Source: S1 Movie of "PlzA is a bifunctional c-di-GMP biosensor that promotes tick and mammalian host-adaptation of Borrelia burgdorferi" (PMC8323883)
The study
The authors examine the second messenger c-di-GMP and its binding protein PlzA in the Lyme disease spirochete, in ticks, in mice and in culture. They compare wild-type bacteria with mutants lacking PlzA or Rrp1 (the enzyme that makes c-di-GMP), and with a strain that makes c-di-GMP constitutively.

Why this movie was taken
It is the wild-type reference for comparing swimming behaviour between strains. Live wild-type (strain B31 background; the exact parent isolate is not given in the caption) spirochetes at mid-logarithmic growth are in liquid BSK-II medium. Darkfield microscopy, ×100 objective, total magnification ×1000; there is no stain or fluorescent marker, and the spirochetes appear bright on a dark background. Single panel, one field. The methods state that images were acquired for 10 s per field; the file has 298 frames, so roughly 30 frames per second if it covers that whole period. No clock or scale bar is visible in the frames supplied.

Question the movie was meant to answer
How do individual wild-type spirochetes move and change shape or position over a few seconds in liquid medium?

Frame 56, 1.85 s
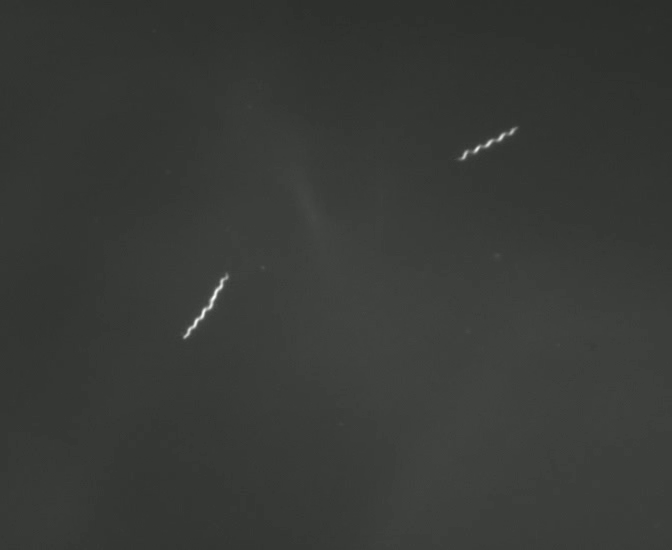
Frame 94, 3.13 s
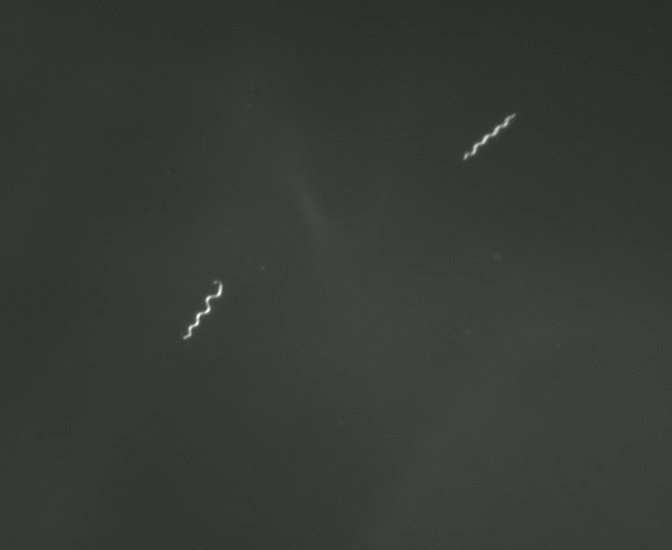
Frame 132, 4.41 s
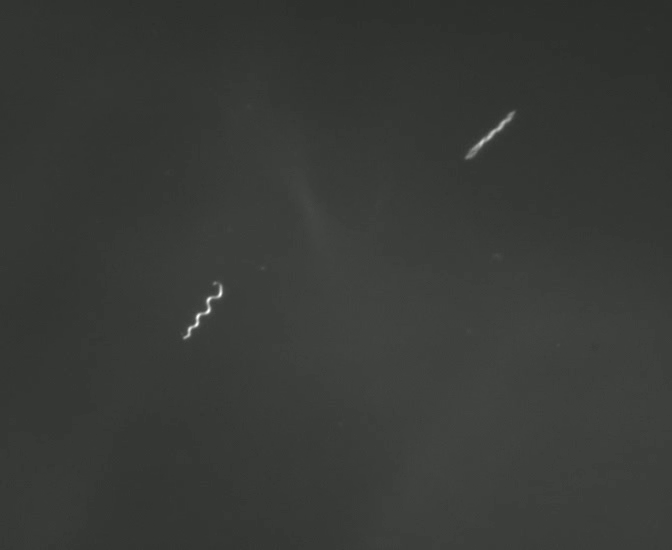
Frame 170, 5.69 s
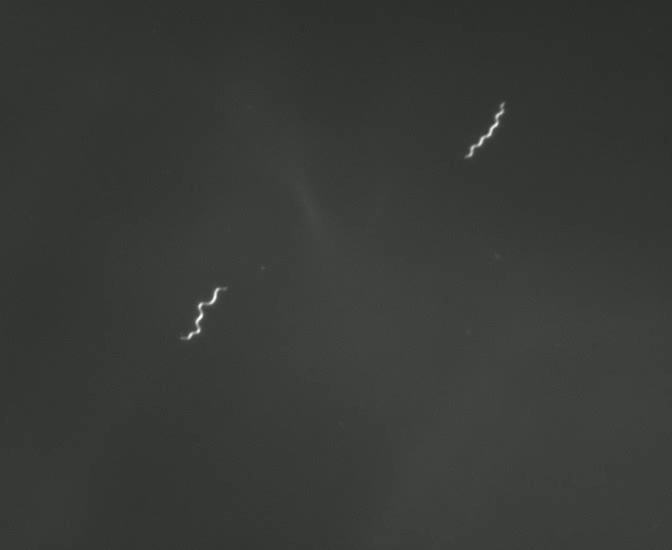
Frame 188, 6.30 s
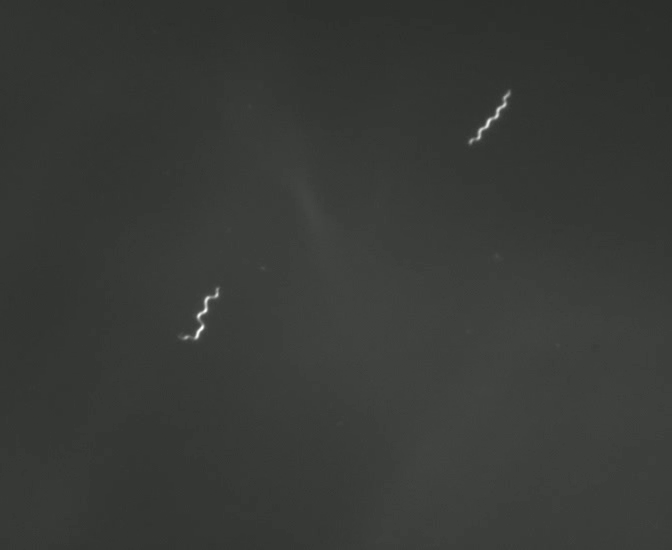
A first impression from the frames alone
Restarts invade the resting body from one pole, and invasion seems slower after longer pauses. At 8.86 s the runner's leading half has shallow driven bends while its trailing half keeps the deep resting bends; the other spirochete shows a similar split between its two halves. The frame-by-frame notes put the time to convert the whole body at about one frame after a pause of about 0.2 s (4.0 s), about 0.1 s after a pause of about 0.4 s (1.28 s), and about 0.3 s after a pause of about 2 s (8.73 s). The other cell took about 0.3 s after a pause of about 0.8 s. The trend rests on very few events and is confounded by slower waves in the late restart. Inference: a longer rest could let the body settle further, adhere at more points, or leave the second polar motor slower to join. Opposite motor rotation during runs is established; how the two poles coordinate restarting is less clear, so a variable lag could report on it.

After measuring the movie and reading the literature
Resting Lyme spirochetes sometimes restart one end first
In two of five measured restarts, in two Lyme disease bacteria, the swimming shape appeared at one end about a quarter of a second before the other, while in the other three the bends relaxed along the whole body within about a frame, and too few events exist to say whether longer rests cause the delay.

Stated first: the test that would show which motor starts when, labelled poles at higher frame rate, cannot be run here, and the pause-length trend failed to reach significance.

A resting Borrelia holds deep, still bends; a swimming one carries shallow, fast waves. The first reader saw the swimming shape enter the resting body from one end. That is real in two of five restarts measured by bend depth, one in each of the two cells. In the upper-right cell, after about 2.2 s of rest, bends relax at frame 262 in the leading third and 270 in the trailing third; in the lower-left cell, after 0.84 s, at 254 and 262. Both are visible in raw frames. The other three convert within about a frame by this measure, although movement onset in the first takes two to five frames depending on method.

Longer pauses do not demonstrably slow the front. Six wild-type events give rho 0.60 (p = 0.21); 17 selected events in three strains give 0.30, or 0.16 without the longest rest. The lower cell's restart at frame 26, after at least 0.81 s, was overlooked: its bends relaxed along the body within a frame. This counterexample is ambiguous, because the burst stalled and vigorous motion returned only at frame 35. Wave frequency is confounded: fast restarts beat near 12 Hz, close to the frame-rate limit, and slow ones at about 4-8 Hz.

A further check supports a two-stage start in those two events. The trailing third first moves weakly, then jumps in one frame: 0.26 to 0.69 at frame 273, and 0.20 to 0.80 at 262. I infer that a second polar bundle then engages; sudden release of a held rear end would look the same. In both slow events the end that moved first became the front, but this is no general rule: three events had no net travel and one, at the resolution limit, went the other way. Bend number rises in fast restarts too, so it does not mark a lag.

Other strains gave no clean repeat: Δrrp1 lags were mostly 1-3 frames after short slow-downs, cDGC offered one step-wise cell, and ΔplzA could not be measured. The paper describes run speed and flexing only. The nearest work opened, a review, says the ends must rotate oppositely and reverse in synchrony, and that diffusion is too slow to coordinate them. What remains new is two timed split-body restarts, a lead rather than a law; key older papers could not be read.

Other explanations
1. Rear end held by local adhesion, glass contact or body curvature, then released (about 20%). For: abrupt jumps; L at 254 is strongly bent whereas at 26 it is straight. Against: U at 262 is not strongly bent. Contact cannot be seen.
2. Slower drive gives a slower front (about 15% as whole cause; likely contributor). For: fast U restarts about 12 Hz, slow ones about 4-8 Hz. Against: L 26 and L 254 start at similar rates, 0.3-0.4 cycle/frame, with different bend-depth lags; Δrrp1 events at 3-6 Hz have short lags, but in another strain with shallower pauses.
3. Longer rest slows invasion (about 12%). For: positive but non-significant ranks; L 26 fits if timed to frame 35. Against: L 26 versus L 254 by bend depth; body depth does not keep increasing after about 0.6 s of U's rest (2.53 then 2.41).
4. Artefact (about 3%). The 8-frame lags are seen in raw frames over a flat resting baseline and exceed keyframe pulses. Lags of 0-2 frames are at the resolution limit.

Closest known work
Nearest: PMC7225975 (opened), review of spirochete motility. Same: the two ends must rotate oppositely and reversal must be synchronized; CheY-P diffusion over 10 µm is put at about 5 s, so another coordination mechanism is suggested; Leptospira pauses and restarts as an end changes shape. Different: no timed restart of a resting Borrelia body in the passages read.
PMC7332011 (opened): Campylobacter jejuni coordinates opposed flagella by wrapping the leading one; it states that asymmetric rotation in B. burgdorferi is demonstrated and explained by structurally distinct polar motors. Different organism, external flagella; no Borrelia restart lag.
PMC7921401 (opened): adhesion-related wriggling and lunging in Borrelia, relevant to the adhesion rival.
PMC3771095 was not available. Older primary Borrelia waveform papers were not read, so novelty is limited to open papers found.
What is left as new: two examples of a timed, split-body restart in Borrelia.

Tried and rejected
Pause-length law: not established, with L 26 ambiguous. Rule that the future front always starts first: dropped as general, because U 174 goes against it at the resolution limit and three events had no net travel. Extra packed bend as a signature of lag: dropped, since bend number rises in fast restarts too. Continued settling: no increase after about 0.6 s in U. Pole identity fixed: L starts from either pole. Automatic detector placed the end of U's long pause at 271 rather than 261, so that event was timed by bend depth and eye. Phase traces fold near 12 Hz and were not used there beyond the first frames. Crossing-cell event in cDGC discarded. The 17-event correlation was hand-selected and is only descriptive.

